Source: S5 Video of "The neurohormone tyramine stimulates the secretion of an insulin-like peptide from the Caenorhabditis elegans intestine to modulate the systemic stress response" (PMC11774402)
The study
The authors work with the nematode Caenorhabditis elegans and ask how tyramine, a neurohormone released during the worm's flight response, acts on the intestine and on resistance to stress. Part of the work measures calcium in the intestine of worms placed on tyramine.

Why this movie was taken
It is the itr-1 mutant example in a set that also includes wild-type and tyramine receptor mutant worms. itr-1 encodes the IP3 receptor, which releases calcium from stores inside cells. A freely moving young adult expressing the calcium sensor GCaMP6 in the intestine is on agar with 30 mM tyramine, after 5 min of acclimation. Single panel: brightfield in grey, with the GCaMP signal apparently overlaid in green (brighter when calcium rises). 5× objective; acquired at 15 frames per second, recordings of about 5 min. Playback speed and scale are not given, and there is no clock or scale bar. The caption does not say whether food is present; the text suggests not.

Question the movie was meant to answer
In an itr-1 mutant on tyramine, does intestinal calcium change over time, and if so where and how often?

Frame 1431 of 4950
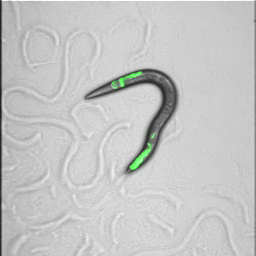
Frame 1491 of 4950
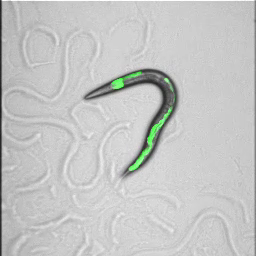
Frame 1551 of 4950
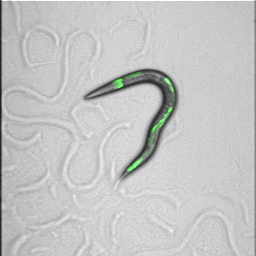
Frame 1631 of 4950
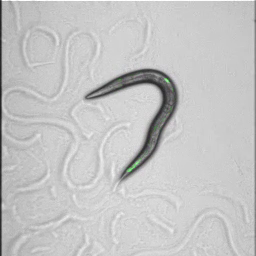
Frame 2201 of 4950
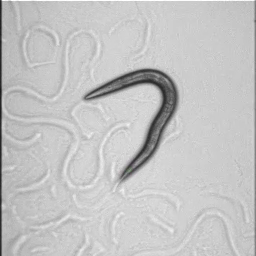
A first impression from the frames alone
Both full spikes light the anterior gut before the mid-gut, as if two ends of the intestine fire nearly together. Seen: at frames 1431 and 3511 the last posterior cells and the anterior gut are both bright while the mid-gut between them is dark; the bend lights only at about 1477-1491 and 3571. The notes place the anterior onset about 1 s after the posterior flare in the first spike, and while the posterior signal was still almost confined to the last cells in the second. Established: the normal wave runs from posterior to anterior through gap-junction-coupled cells. The notes report posterior, mid-gut, then anterior order in the companion wild-type worm on tyramine. Inference: with weak ITR-1 the anterior cells may act as a second initiation site, entrained to the posterior one by a fast subthreshold signal. Alternatively a wave below the display threshold crosses the mid-gut, or the mid-gut reaches threshold late because its sensor is dimmer or covered by gonad. Only two spikes in one worm show it.

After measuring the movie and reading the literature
Mutant worm gut fires from both ends
In both calcium spikes of this one IP3-receptor mutant worm, the gut lights almost together at the tail end and near its front, and the middle lights last; the paper's kymographs plot this, and a similar pattern in one mutant worm without tyramine, but the passages read do not mention it.

What could not be tested comes first: whether the front of the gut is truly its own start site, what links it to the tail, and how many itr-1 worms do this. The movies contain one itr-1 worm, and the order in most other itr-1 worms is too small to read in Fig 5D.

What is seen: in 2 of 2 spikes, about 139 s apart, the tail cells flare and 0.2-1.0 s later a spot at 24-26% of body length lights. From that spot the signal spreads toward the head and rearward to 34%. A separate front climbs from the tail. The bend at 42-50% half-rises 6-7 s after the anterior spot. Normally the wave runs from rear to front.

The overlay is thresholded. A dim cell should go on late and off early; the bend goes on late and off late. That holds only for 42-50%: bands at 56-76% go off at times overlapping the bright front ring, and dimmer pixels tend to start later. The better evidence is Fig 5B, the same worm on a continuous scale, where the middle is still at baseline when both ends are lit.

Comparison worms, none itr-1: the readable mid band rises before the front in 9 of 9 spikes in S3 and 8 of 8 in S4. In S1 the front and 42-48% rise together in 5 of 5, but in 2 of 5 spikes a noisy 54-60% band rises after the front, so ordinary variation is not ruled out. S2 was not scored.

A second itr-1 worm, without tyramine, shows early ends and a late middle in Fig 5A, read by eye, with a front band already bright beforehand. This makes a need for tyramine unlikely but does not prove that the mutation is the cause.

Best reading: two near-simultaneous rises with converging fronts in this worm. Coupling by electrical spread, a faint fast wave or displaced gut contents is inference; the close timing argues against chance.

The paper plots the pattern but the passages read do not describe it. The nearest opened paper reports, from earlier work, ectopic starts in PLC-beta mutants and misdirected waves in gap-junction mutants. What is left as new is the paired two-end start in an IP3-receptor mutant, and older imaging papers I could not open may already hold it. The authors' raw itr-1 kymographs would settle how common it is.

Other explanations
1. Display threshold or dim mid-gut hides an ordinary wave (about 12%). For: overlay cut-off; 56-76% fall times overlap the anterior ones. Against: late-off bend; continuous-scale Fig 5B.
2. A faint fast wave crosses the mid-gut first, or mid-gut kinetics are slower (about 20%, overlaps the main reading). For: small, slow mid-gut signals. Against: progressive fronts from both sides. Not excluded.
3. Residual tyramine-evoked multi-site waves, as described for wild type (about 8%). For: same drug. Against: similar shape in one itr-1 worm without tyramine.
4. Ordinary variation also present in wild type (about 15%). For: late 54-60% band in 2 of 5 S1 spikes. Against: S3 9 of 9 and S4 8 of 8 run toward the head in readable bands; S1 has no focus at 24-26%.
5. Movement or contraction (under 5%). Against: nearly stationary worm, spread from a spot.
6. Chance alignment (under 3%).
These are not exclusive and do not sum to one.

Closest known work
Nearest opened: PMC4657007 (passages), citing earlier work: in egl-8 (PLC-beta) mutants waves 'initiate ectopically and arrhythmically'; in inx-16 mutants they are eliminated, misdirected or retarded. Same: a weakened IP3 pathway with abnormal start sites. Left as new: a paired, near-simultaneous start at both ends in an IP3-receptor mutant.
PMC11774402 (source, opened): plots the pattern without comment; describes multi-site waves in wild type on tyramine.
PMC2409367 (passages): opposite-direction waves have been observed, citing Nehrke 2008.
PMC9120479 (passages): normal wave timing. PMC9374441 (passages): itr-1(sa73) slow, variable cycles; the calcium imaging described is of posterior cells.
Not opened, so novelty is uncertain: Teramoto & Iwasaki 2006, Peters 2007, Nehrke 2008, Espelt 2005.

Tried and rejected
Simple display-threshold artefact: made unlikely, not eliminated. Tyramine requirement: made unlikely by one worm. Movement: made unlikely. Not usable: half-rise times of permanently bright posterior bands in S2-S4; S1 after the head/tail flip near frame 3640 (reversed by hand); S2 tracking before frame 1750; Fig 5D for order. The pixel onset-versus-peak plot shows dimmer pixels tending to start later, as a threshold effect would, so it partly favours rival 1. Posterior contraction timing was judged only by eye.

